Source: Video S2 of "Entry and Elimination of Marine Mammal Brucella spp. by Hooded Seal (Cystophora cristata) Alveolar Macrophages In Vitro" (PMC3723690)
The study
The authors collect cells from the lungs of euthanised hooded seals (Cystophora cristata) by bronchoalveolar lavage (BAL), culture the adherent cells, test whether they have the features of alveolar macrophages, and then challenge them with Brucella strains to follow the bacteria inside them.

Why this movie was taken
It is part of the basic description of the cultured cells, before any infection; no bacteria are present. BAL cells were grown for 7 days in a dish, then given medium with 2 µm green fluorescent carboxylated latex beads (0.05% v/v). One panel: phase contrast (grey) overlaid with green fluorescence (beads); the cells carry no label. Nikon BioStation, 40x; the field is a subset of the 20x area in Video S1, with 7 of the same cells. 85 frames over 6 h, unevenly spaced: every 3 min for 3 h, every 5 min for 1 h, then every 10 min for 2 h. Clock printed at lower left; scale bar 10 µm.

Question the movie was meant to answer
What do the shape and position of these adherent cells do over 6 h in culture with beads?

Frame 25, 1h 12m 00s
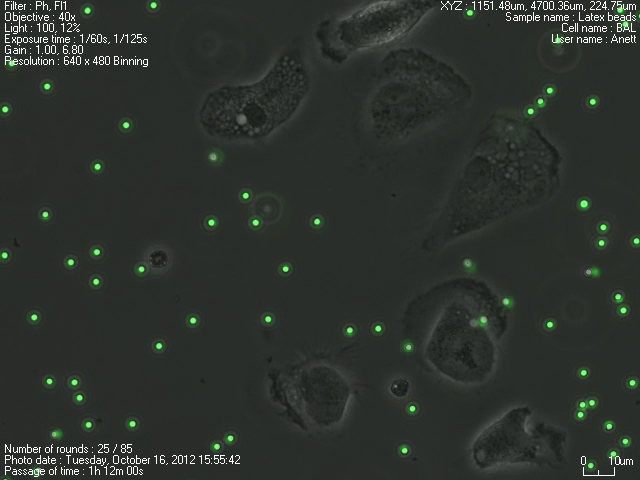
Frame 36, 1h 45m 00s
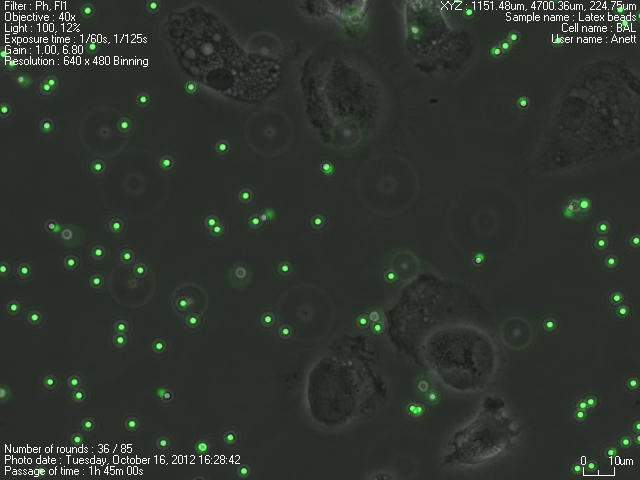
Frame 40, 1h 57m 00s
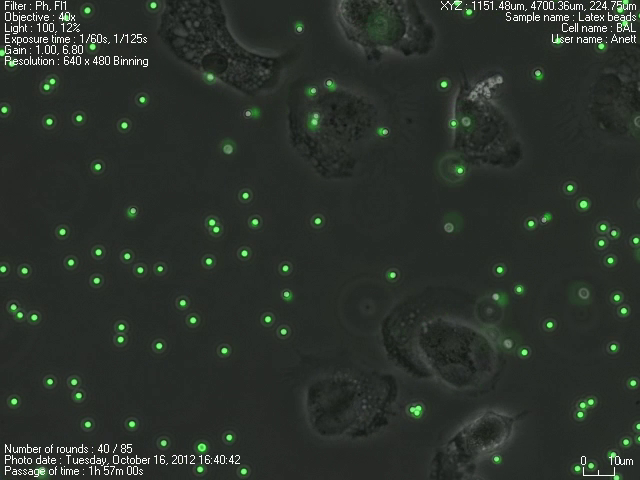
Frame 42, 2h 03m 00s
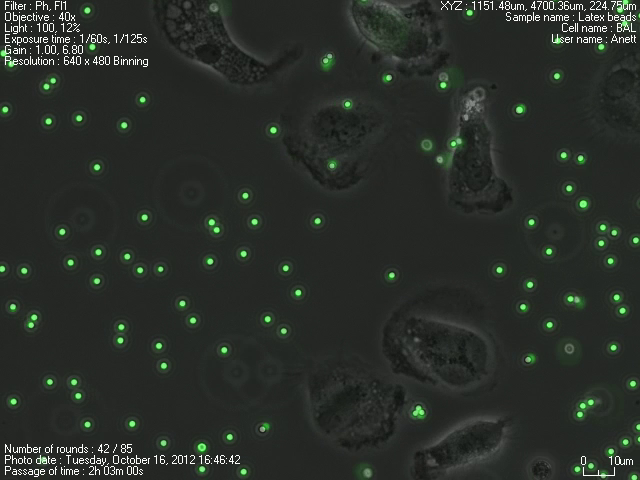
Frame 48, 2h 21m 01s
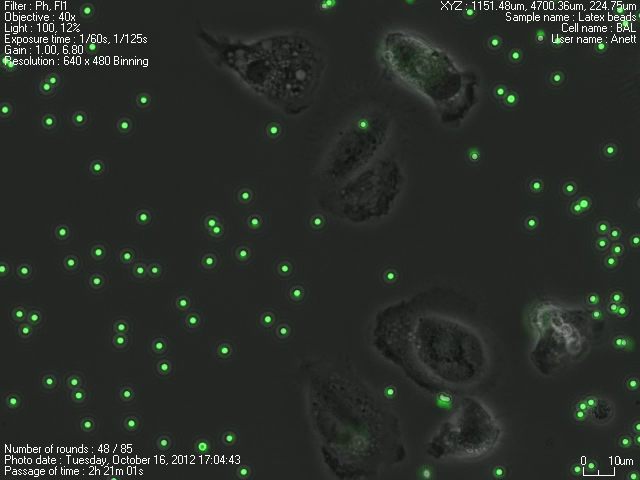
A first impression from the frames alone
The substrate the macrophages use stays almost free of settled beads while both flanks fill. Frames show beads accumulating and staying in place for hours on both sides, while the strip where the cells sit and travel holds only a few lasting beads, clearest from 2h21 to 6h00. The strip includes ground that no cell covers late in the movie. Sweeping by cells, export of beads, or a cell-conditioned surface (secreted matrix, trail material) that beads do not stick to would all fit. If it is cell-made, clearance by these cells would be far larger than counting beads on cells suggests. The cause is inference.

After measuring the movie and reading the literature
Crawling seal lung macrophages clear settled beads
In one field of seal lung macrophages, over half of the settled plastic beads that a crawling cell passed over were no longer in place once it moved on, which helps keep a strip of dish nearly bead-free.

No cell-free dish, immobilised cells or outside-only bead stain exists here, so mechanism is untested. What the movies show is narrower.

As 2 um beads rain onto crawling hooded seal alveolar macrophages, ground the cells work stays nearly bare while both sides fill. At frame 61 of Video S2, vacated ground near cells held 0.5 settled beads per 1e4 px against 4.9 on distant, never-covered ground. The band is also plain in S1, the same field at 20x.

Cells empty spots where beads had settled. After a cell passed over a resting bead and moved off, the spot was empty in 15 of 22 cases in S2 and 93 of 167 in S1, against 2-3% for never-covered beads over the same times. These two movies share cells. In S3, an independent field, it was 6 of 17 against 9.8%. So clearing is incomplete. It is also uneven: 10 of 13 under one S1 cell, 4 of 22 under another. My earlier, higher figures counted beads only hidden by cells.

One S1 cell shows the act in frames 50-61: a bare wake, beads pushed ahead, and a bundle of beads and debris hauled at the rear. Its signal was about 9-10 beads, but inside and outside cannot be told apart.

Does the cell also leave a less sticky surface? Mostly not: lasting arrivals on vacated ground were 91 against 90.8 expected on the oldest vacated ground in S1, and 24 against 22.6 summed over S2. Yet close to cells vacated ground received fewer lasting beads than never-covered ground (S1, 6-20 units: 7.9 against 16.2, 7.8 against 17.3, 4.2 against 14.5), and one S2 gap, picked because it was empty, kept none. Unseen veils or beads pushed ahead could cause this. A local surface effect is therefore not excluded.

Flow alone is unlikely, because control beads stay put. In S1, never-covered ground near cells was as full as the flanks; in S2 there was too little such ground, and it was not full.

The source passages and Figures 1 and 4 do not report cleared ground. Elsewhere this is a known behaviour: phagokinetic tracks on fluorescent microspheres and on carboxylated latex. What is left as new is the seal macrophage, the incomplete and cell-dependent clearing, and the possible hauling, which rests on one cell. Confocal sections with an outside-only stain, and immobilised cells, would settle it.

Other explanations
A. Less sticky, cell-conditioned ground. Not excluded near cells; about 0.2 as a contributor, 0.05 as the main cause.
For: near cells, vacated ground got fewer lasting arrivals than never-covered ground. S1, 6-20 units: 7.9 v 16.2, 7.8 v 17.3, 4.2 v 14.5 per 1e4 px per h (18 v 21, 23 v 14, 20 v 4 events). S1, 20-45 units: 11.2 v 12.1, 10.2 v 10.2, 5.9 v 9.6. S2, 20-45 units: 1.2 v 2.0, 0.9 v 1.9, 0.6 v 0.4. The settling fraction was also lower: S1 6-20 units 0.17 v 0.36, 0.17 v 0.19, 0.19 v 0.40. S2 far ground, frames 11-36: 0 v 29 arrivals. The empty S2 gap: 0 against 2.5 (S2) or 3.6 (S1) expected after last cover, while mobile beads crossed it.
Against: overall arrivals after abandonment are near expectation, and far from cells S1 rates and losses match (15.5 v 12.3, 7.3 v 6.7, 6.1 v 4.9; loss 0.103 v 0.104 per bead-h). The near-cell difference could come from unseen veils or from beads pushed onto ground ahead of cells; neither was tested.
B. Settling or flow pattern unrelated to cells. Against: control beads stay (empty 2-3% in S1/S2). Mobile beads and two arrival waves show that flow exists. About 0.03 as main cause.
C. Detection loss under cells. Now tested: spots are empty after cells leave. About 0.02 for the bare ground.
D. Shielding without removal. Contributes (lasting arrivals on S2 cell masks 0.1-0.3 against 0.8-2.3 far), but cannot empty occupied spots.

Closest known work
Nearest: PMC1079802 (opened at passages). Cells moving on 1 um fluorescent microspheres leave non-fluorescent tracks as they move and ingest; cites Albrecht-Buehler 1977. Same: bead-free wake and bead-loaded cell. Differs: glioma lines and astrocytes, pre-coated beads, cleared beads judged ingested.
PMC2195451 (opened at passages): motile cells clear 340 nm carboxylated latex beads along their paths, with movies. Same surface chemistry; other cells and bead size.
PMC5691206 (opened at passages): spreading cell aggregates clear microparticles; cites single cells that 'vacuum-clean' particles.
PMC9340215 (opened at passages): macrophage-like cells, bead uptake and speed; no cleared tracks in what I read.
PMC7056993 (not opened, search opening only): mouse alveolar macrophage motility and phagocytosis.
Left as new: the species and cell type, 2 um beads settling during the movie, incomplete and cell-dependent clearing, and one cell hauling a bundle.

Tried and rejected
First removal measure (bead track gone within 8 frames) was too generous because beads hidden by a cell count as gone; replaced by the after-departure test, which lowered S1 from 65% to 56%, S2 from 82% to 68% and S3 from 65% to 35%.
Crude S1 masks showed almost no density deficit (frame 85: crossed 27.1, fringe 31.9, far 25.0); debris and bead clumps contaminated them, so masks were cleaned.
S2 loss on vacated ground 6-20 units from cells was higher than on never-covered ground (7 in 13 bead-h against 0 in 3), but S1 gave 0.318 against 0.354.
Cargo values after frame 54 were dropped because the mask merges with a neighbour. Two scripts returned nothing and were rewritten.

